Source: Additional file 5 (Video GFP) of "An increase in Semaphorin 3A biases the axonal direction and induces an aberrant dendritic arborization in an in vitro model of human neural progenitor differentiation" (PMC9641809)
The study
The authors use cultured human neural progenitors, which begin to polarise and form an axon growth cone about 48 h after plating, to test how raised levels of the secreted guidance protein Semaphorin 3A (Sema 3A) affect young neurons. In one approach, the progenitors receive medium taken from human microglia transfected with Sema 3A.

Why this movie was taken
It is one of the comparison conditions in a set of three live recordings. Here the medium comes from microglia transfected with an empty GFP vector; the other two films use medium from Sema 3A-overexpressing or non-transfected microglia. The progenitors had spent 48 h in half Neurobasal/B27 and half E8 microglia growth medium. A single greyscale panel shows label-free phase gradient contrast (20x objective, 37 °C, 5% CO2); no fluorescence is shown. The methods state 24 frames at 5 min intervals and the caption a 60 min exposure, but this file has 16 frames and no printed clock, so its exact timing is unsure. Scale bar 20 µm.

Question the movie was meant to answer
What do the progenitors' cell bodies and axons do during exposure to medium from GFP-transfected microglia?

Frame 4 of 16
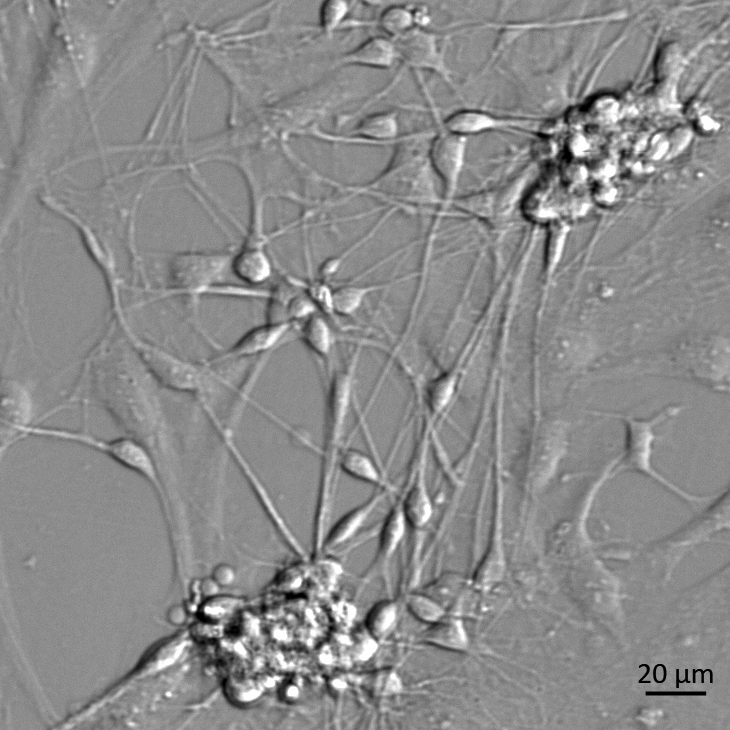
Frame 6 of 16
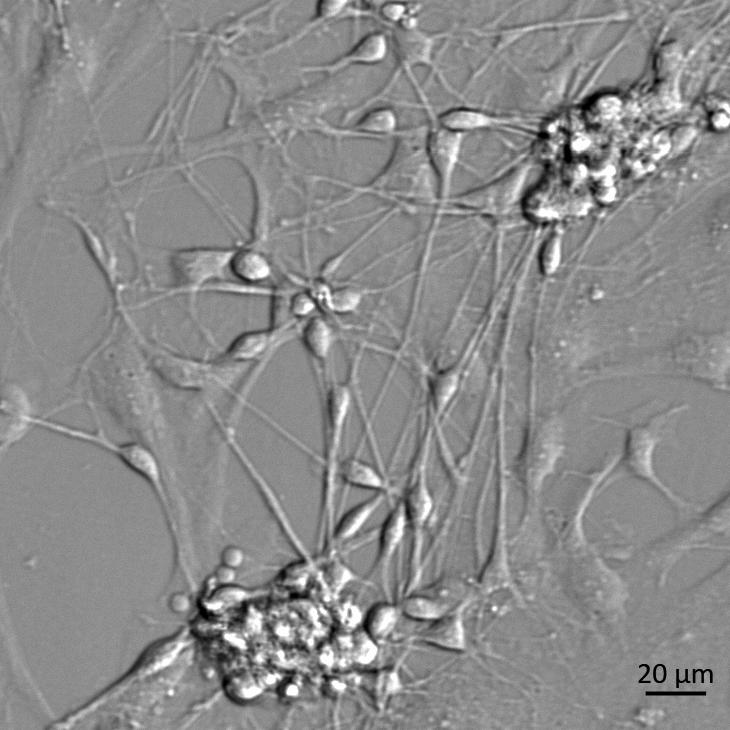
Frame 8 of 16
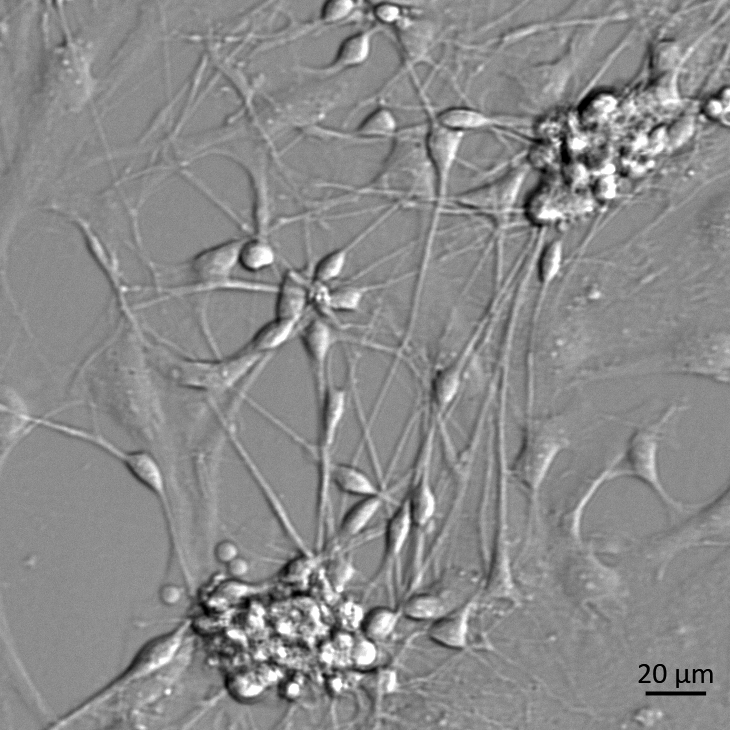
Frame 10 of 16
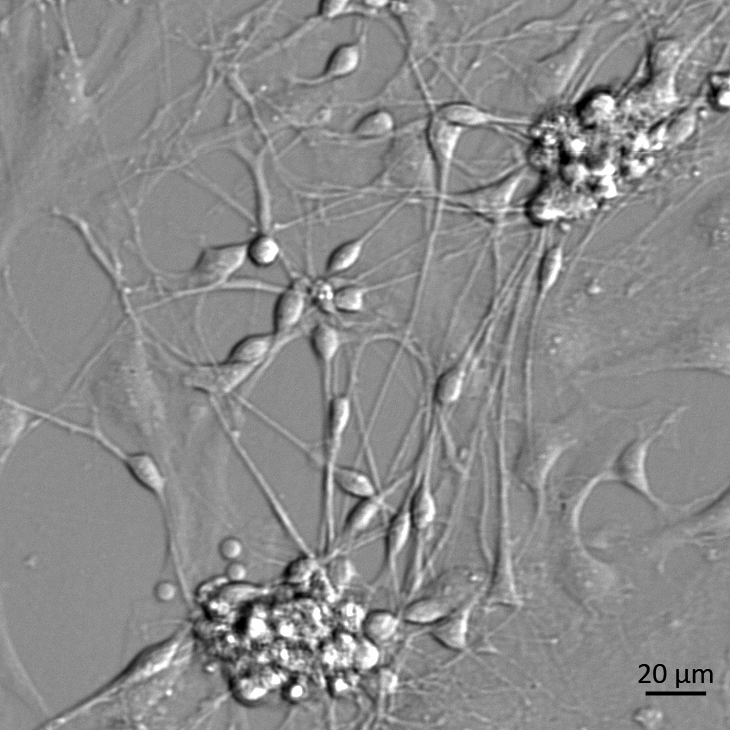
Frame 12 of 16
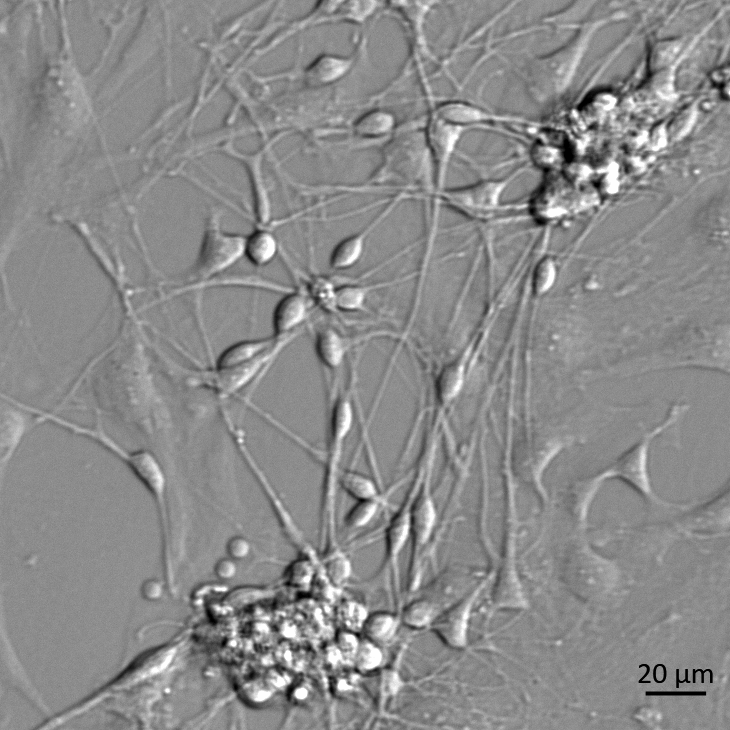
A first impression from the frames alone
A bead at the thick-to-thin step of the diagonal bundle barely moves, then travels toward the aggregate. Seen: a small bead sits where the bundle changes from a thin outer strand to a thicker inner one. It shifts only about 2 µm between frames 4 and 11, then about 7 µm toward the aggregate by frame 16, while the bundle becomes irregular and a thin strand persists beyond it. The late movement overlaps the gathering of the broad cell at the upper end. The bead moves away from that cell, so simple pulling by the cell is a poor explanation. Inference: the bead may be the retracting tip of some neurites withdrawing along a surviving one, with the broad cell's change in shape removing their anchor. A cargo swelling or membrane bead moving along an intact neurite would look similar. This refines the earlier description of thinning into a directed, delayed event.

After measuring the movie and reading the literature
A bead slides along a nerve-fibre strand
In one strand, a tiny bead stays almost still and then shifts about 7 µm toward a cell clump, but the strand carries on past it, so it is more likely a swelling or attachment point sliding or being dragged along than the tip of a withdrawing fibre.

This is one bead on one strand in one movie. A strand of neurites runs from a broad, flat cell to the lower aggregate, and a bead about 2 µm wide sits near its upper end. The first reader saw it wait, then travel inward, and proposed that it was the tip of neurites withdrawing along a survivor.

The cause could not be established, and the one test available went against a simple story: after correcting for drift, the bead's steps do not significantly follow those of the cell (r=0.09 to 0.36, p=0.10 to 0.40). In the largest step, frames 13-14, the bead moves 1.9-3.4 µm and the cell end less than 1 µm.

The motion is real. The bead shifts about 2 µm between frames 4 and 11, mostly sideways, and about 7.5 µm between frames 11 and 16, while a speck on the dish moves 0.3 µm along the same axis.

Other parts need correcting. The strand's thick inner part ends about 20-28 µm inside the bead, and that boundary moves from about 33 to 23 µm from the aggregate by frame 10, before the bead travels. The strand continues past the bead; contrast is mildly lower beyond it in frames 13-15 and equal in frame 16, so withdrawal of a few fine neurites is not excluded. The bead is often two spots beside the strand.

As the broad cell gathers over frames 11-16, its lower end shifts inward by 3.7-6.2 µm against 6.2-7.6 for the bead. The first reader was therefore partly right that the bead outruns the cell. Early on it sits where the cell's edge crosses the strand, and a faint fibre later joins it to that edge. I favour a swelling or attachment node on a continuing strand, either dragged with slip (about 40%) or sliding by itself (about 35%). A retracting tip is about 15%. Membrane and microtubule labels would decide.

No exact match exists in the other two films (0 of 2); one Ctrl varicosity moves similarly but trails its soma.

The passages read and Figs 3, 4, 6 and S2 do not describe the bead. Fig. 4B shows this field in reverse order to the movie, so 'toward the aggregate' depends on which is right; early drift in all three movies mildly favours the movie. Its Ctrl and Sema 3A rows also appear exchanged relative to the video files. Moving axon junctions (PMC5478281), retraction bulbs and swellings on retraction fibres are known. Little is left as new.

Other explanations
1. Retracting tip of some neurites along a survivor (first reader), about 15%. For: the bead outruns the cell at f13-14; inward movement; thin strand beyond; mild contrast drop at the bead in f13-15 (46 vs 38, 45 vs 31, 46 vs 37). Against: no drop at f16 (40 vs 40); the large thick-to-thin step is elsewhere and moves earlier; the bead is a doublet beside the strand.
2. Debris stuck to the strand, about 8%. For: round, bright, off-axis. Against: persists at the cell-strand crossing and resolves into two spots.
3. Drift, focus or display artefact, under 2%: fixed speck steady, sharpness steady.

Direction of time is a separate doubt: the GFP row of Fig. 4B runs opposite to the movie; its '60 min' panel matches movie frame 1 and its '0 min' panel a late frame, about 14-16 (matched by eye). Drift is largest in the first interval of 3 of 3 movies, mildly favouring the movie's order. If the figure is right, the bead moves outward while the cell spreads.

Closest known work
Nearest opened: PMC5478281 (passages): in mouse olfactory explants axon shafts zip and unzip, vertices move at about 1 µm/min, and explant contraction remodels the network. Same: junction points shift along strands under tension and adhesion. Differs: axon-axon vertices, not a bead at the edge of a broad cell.
PMC3705140 (passages): growth cone collapse with a retraction bulb, or retraction fibres left attached. Same: bulb moving inward with thin fibre beyond. Differs: labelled microtubules show a real neurite end; none is shown here.
PMC9950420 (passages): swellings form on retraction fibres, partly by tension. Same: bead on a fibre near a retracting edge. Differs: non-neuronal, labelled.
PMC4699001 and PMC10999686: search results only, not opened.
Left as new: only the single unlabelled example in human neural progenitors, with no mechanism shown.

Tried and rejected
- First submission put dragging by the cell at 60%; lowered to 40% after the step-by-step test.
- Raw correlation with the node (r=0.50, p=0.038) was rejected because the fixed speck correlates almost as well (r=0.45), i.e. shared residual drift; corrected p=0.10.
- The first speck tracker jumped to brighter structures after f5; template matching was used.
- Whole-frame registration in a check mixes cell motion with drift; median local shifts used.
- The two-level step fit failed at f3 and was unstable late; half-height edge used.
- Ctrl bead back-tracking was jittery and not used; the Ctrl fixed-speck check was uninformative.
- Hand-marked anchors and template tracks of the cell end disagree (6.2 vs 3.7 µm), so both are given.

